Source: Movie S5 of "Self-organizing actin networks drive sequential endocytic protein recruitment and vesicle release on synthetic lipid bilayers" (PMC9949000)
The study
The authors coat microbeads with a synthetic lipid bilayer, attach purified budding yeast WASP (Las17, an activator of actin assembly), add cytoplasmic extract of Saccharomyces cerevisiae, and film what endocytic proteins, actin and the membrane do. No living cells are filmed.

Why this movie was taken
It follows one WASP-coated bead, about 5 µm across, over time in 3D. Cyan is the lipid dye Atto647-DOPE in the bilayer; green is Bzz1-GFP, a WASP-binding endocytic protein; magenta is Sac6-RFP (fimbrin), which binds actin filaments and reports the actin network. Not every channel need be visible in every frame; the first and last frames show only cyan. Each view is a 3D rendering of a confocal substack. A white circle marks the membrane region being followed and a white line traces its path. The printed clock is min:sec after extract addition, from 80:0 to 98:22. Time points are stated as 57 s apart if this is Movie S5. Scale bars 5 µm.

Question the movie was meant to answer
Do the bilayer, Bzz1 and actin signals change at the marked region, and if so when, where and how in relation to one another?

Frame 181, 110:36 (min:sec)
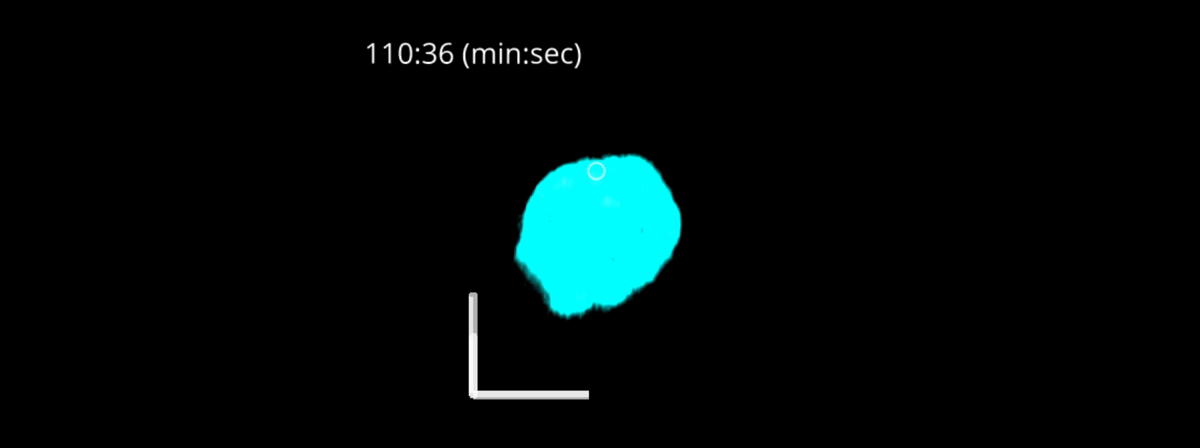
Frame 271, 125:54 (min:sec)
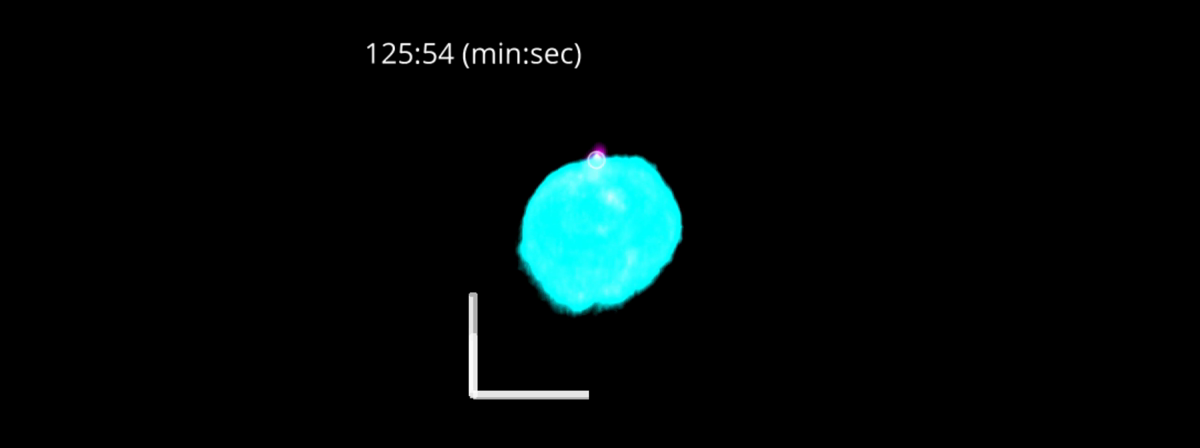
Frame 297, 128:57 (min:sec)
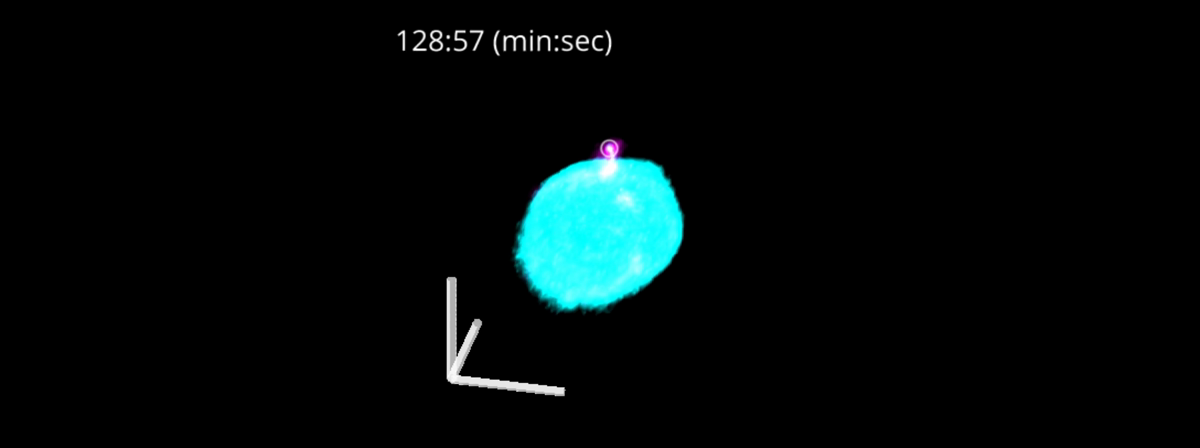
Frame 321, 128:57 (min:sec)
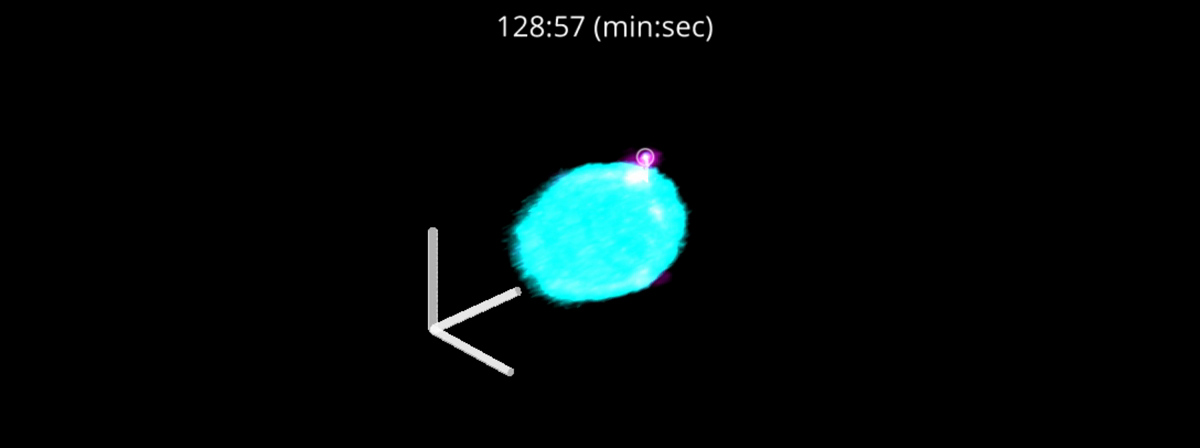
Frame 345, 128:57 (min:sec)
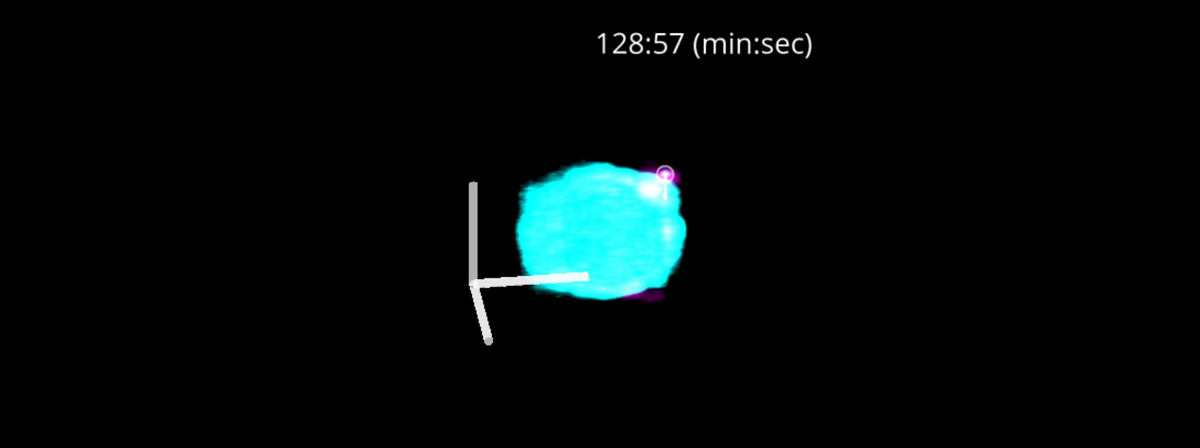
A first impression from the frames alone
Actin builds for several minutes on stationary membrane before outward motion starts. Seen: Sac6 inside the circle grows roughly tenfold from about 114 to 121 min with no net displacement. Steady outward motion starts near 122 min, and Sac6 projects beyond the bilayer by 123:21. Inference: the network must reach a critical density, thickness or crosslinking, or a critical coupling to lipid, before it can lift a membrane adhering to the bead. With no turgor, bilayer–bead adhesion and membrane tension could set the threshold. Alternatively, motion begins earlier but points along the optical axis or lies below resolution.

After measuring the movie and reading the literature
Actin gathers minutes before the membrane moves out
At the one marked spot on this membrane-coated bead in yeast extract, an actin-binding protein builds up for about three to four minutes before the spot moves outward, a lag the authors already plot for this very bead.

What could not be tested comes first. The proposed cause, a critical actin level for lifting the bilayer, needs unnormalised Sac6 at motion onset over many sites, and changes in membrane tension or adhesion. Neither is available, so that claim stays open.

The bead is that of Movie S6 and the top row of Figure S4. At its one marked site the order of events holds. The circle shows no displacement above noise from 114 to 121.6 min, then moves outward from about 122 min at 0.11 um/min. Motion along the viewing axis is unlikely: the traced path stays mostly vertical as the view turns, and the authors' 3D displacement is flat until 121.5 min.

Two details change. The 'tenfold' rise belongs to the rendering, which hides low values. The authors' plotted rise is about 1.7-fold, or nearly fourfold above its earlier level. And the early rise is partly bead-wide: the whole bead gains Sac6 from 113.6 min, while the site exceeds its surround from 118.2-118.9 min for five ways of measuring it. The local lead is thus about 3-4 min, or 2-6 min under other definitions.

Several results go against a clean 'still, then released' picture. The site may creep outward from 117 min at 0.01 um/min, and this weak drift correlates with Sac6. Positions were placed by hand in a saturated lipid display, so bending below about 0.1 um is not excluded. Of three other budding movies, S8 shows the lag clearly, S7 creeps during the rise, and S5 moves almost at once. A second Sac6 spot on the bead face becomes as bright in the rendering without visible budding; it is seen in a different projection, so this only weakly opposes a threshold set by Sac6 amount alone.

The lag is in the paper: in the text, as a mean of 37 events in Figure 3C, and for this bead in Figure S4B. In the passages I read the authors do not propose a critical actin level for lifting. Delays and linker thresholds before internalisation are already modelled for mammalian pits (PMC7041948), and a WASP threshold for actin onset is known in yeast (PMC5559269).

My conclusion is limited to this site: the order is real, smaller and later than described, and already reported. What is left as new is only the separation of bead-wide from local Sac6.

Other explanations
1. Mechanical threshold (critical actin amount, crosslinking or coupling before the bilayer lifts). Tests needed: unnormalised Sac6 at onset over many sites, and varied tension or adhesion; neither can be run from these files. FOR: fairly sharp motion onset after Sac6 excess built for 3-4 min. AGAINST: one site; no plateau in Sac6 through onset; S5 moves at once; a face spot with as much rendered Sac6 does not visibly bud, though it is projected differently and may point at the viewer. My readings of normalised Sac6 at inflection (about 0.46, 0.58, 0.58, 0.56) are each scaled to the trace's own maximum and are not a shared level. About 10%.
2. Motion begins earlier, below resolution. FOR: positions placed by hand in TrackMate; the displayed lipid is saturated and a separate lipid spot appears only after about 124 min in Fig S4A; weak creep from 117 min, correlated with red. AGAINST: creep is tenfold slower than later motion and near noise. Some sub-0.1 um bending, about 40%; can coexist with the best explanation.
3. Motion along the optical axis. AGAINST: the traced path stays mostly vertical at all rotation angles; the paper's 3D displacement is flat. About 3%.
4. Display scaling, bead-wide rise or spill-in. As sole cause about 5%: site gain exceeds all 22 rim sectors, although the face spot gains 66 units, close to the site's 86. As the cause of the 'tenfold' size and of the 114 min start, about 85%.

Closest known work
Nearest, opened: PMC9949000 (source). Same event and same lag, plotted for this bead and as a mean of 37 events. Left as new: only the separation of bead-wide from site-specific Sac6 at one site, a technical refinement.
PMC10235984 (PNAS version): tried, not in the open collection, not read.
PMC7041948 (opened, passages): simulated mammalian pits internalise 'after a delay of variable length'; about 200 Arp2/3 complexes needed for robust internalisation and a threshold of about 100 Hip1R linkers. Same delay and threshold idea; differs in system, no bead bilayer.
PMC5559269 (opened, passages): WASP/WIP threshold for actin onset in yeast cells; not a threshold for membrane motion.
PMC6684269 (opened, passages): in yeast cells actin network growth sets inward speed against turgor; cites strong substrate adhesion as a condition in which actin is required.
PMC6908435 (abstract only): about 70 WASP molecules activate Arp2/3 to drive invagination.
PMC6834286 (abstract only): softer actin networks go with less efficient endocytosis.

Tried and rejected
First ring tracker lost the circle after 126.9 min; replaced. Optical-axis motion rejected. Display or spill-in as the sole cause rejected. A common Sac6 level at onset could not be tested (self-normalised traces, differing display scales). Projected tracking in S7 jumps after about 102 min, so only its earlier points and Fig S4B are used. The S5 label for this movie was rejected.

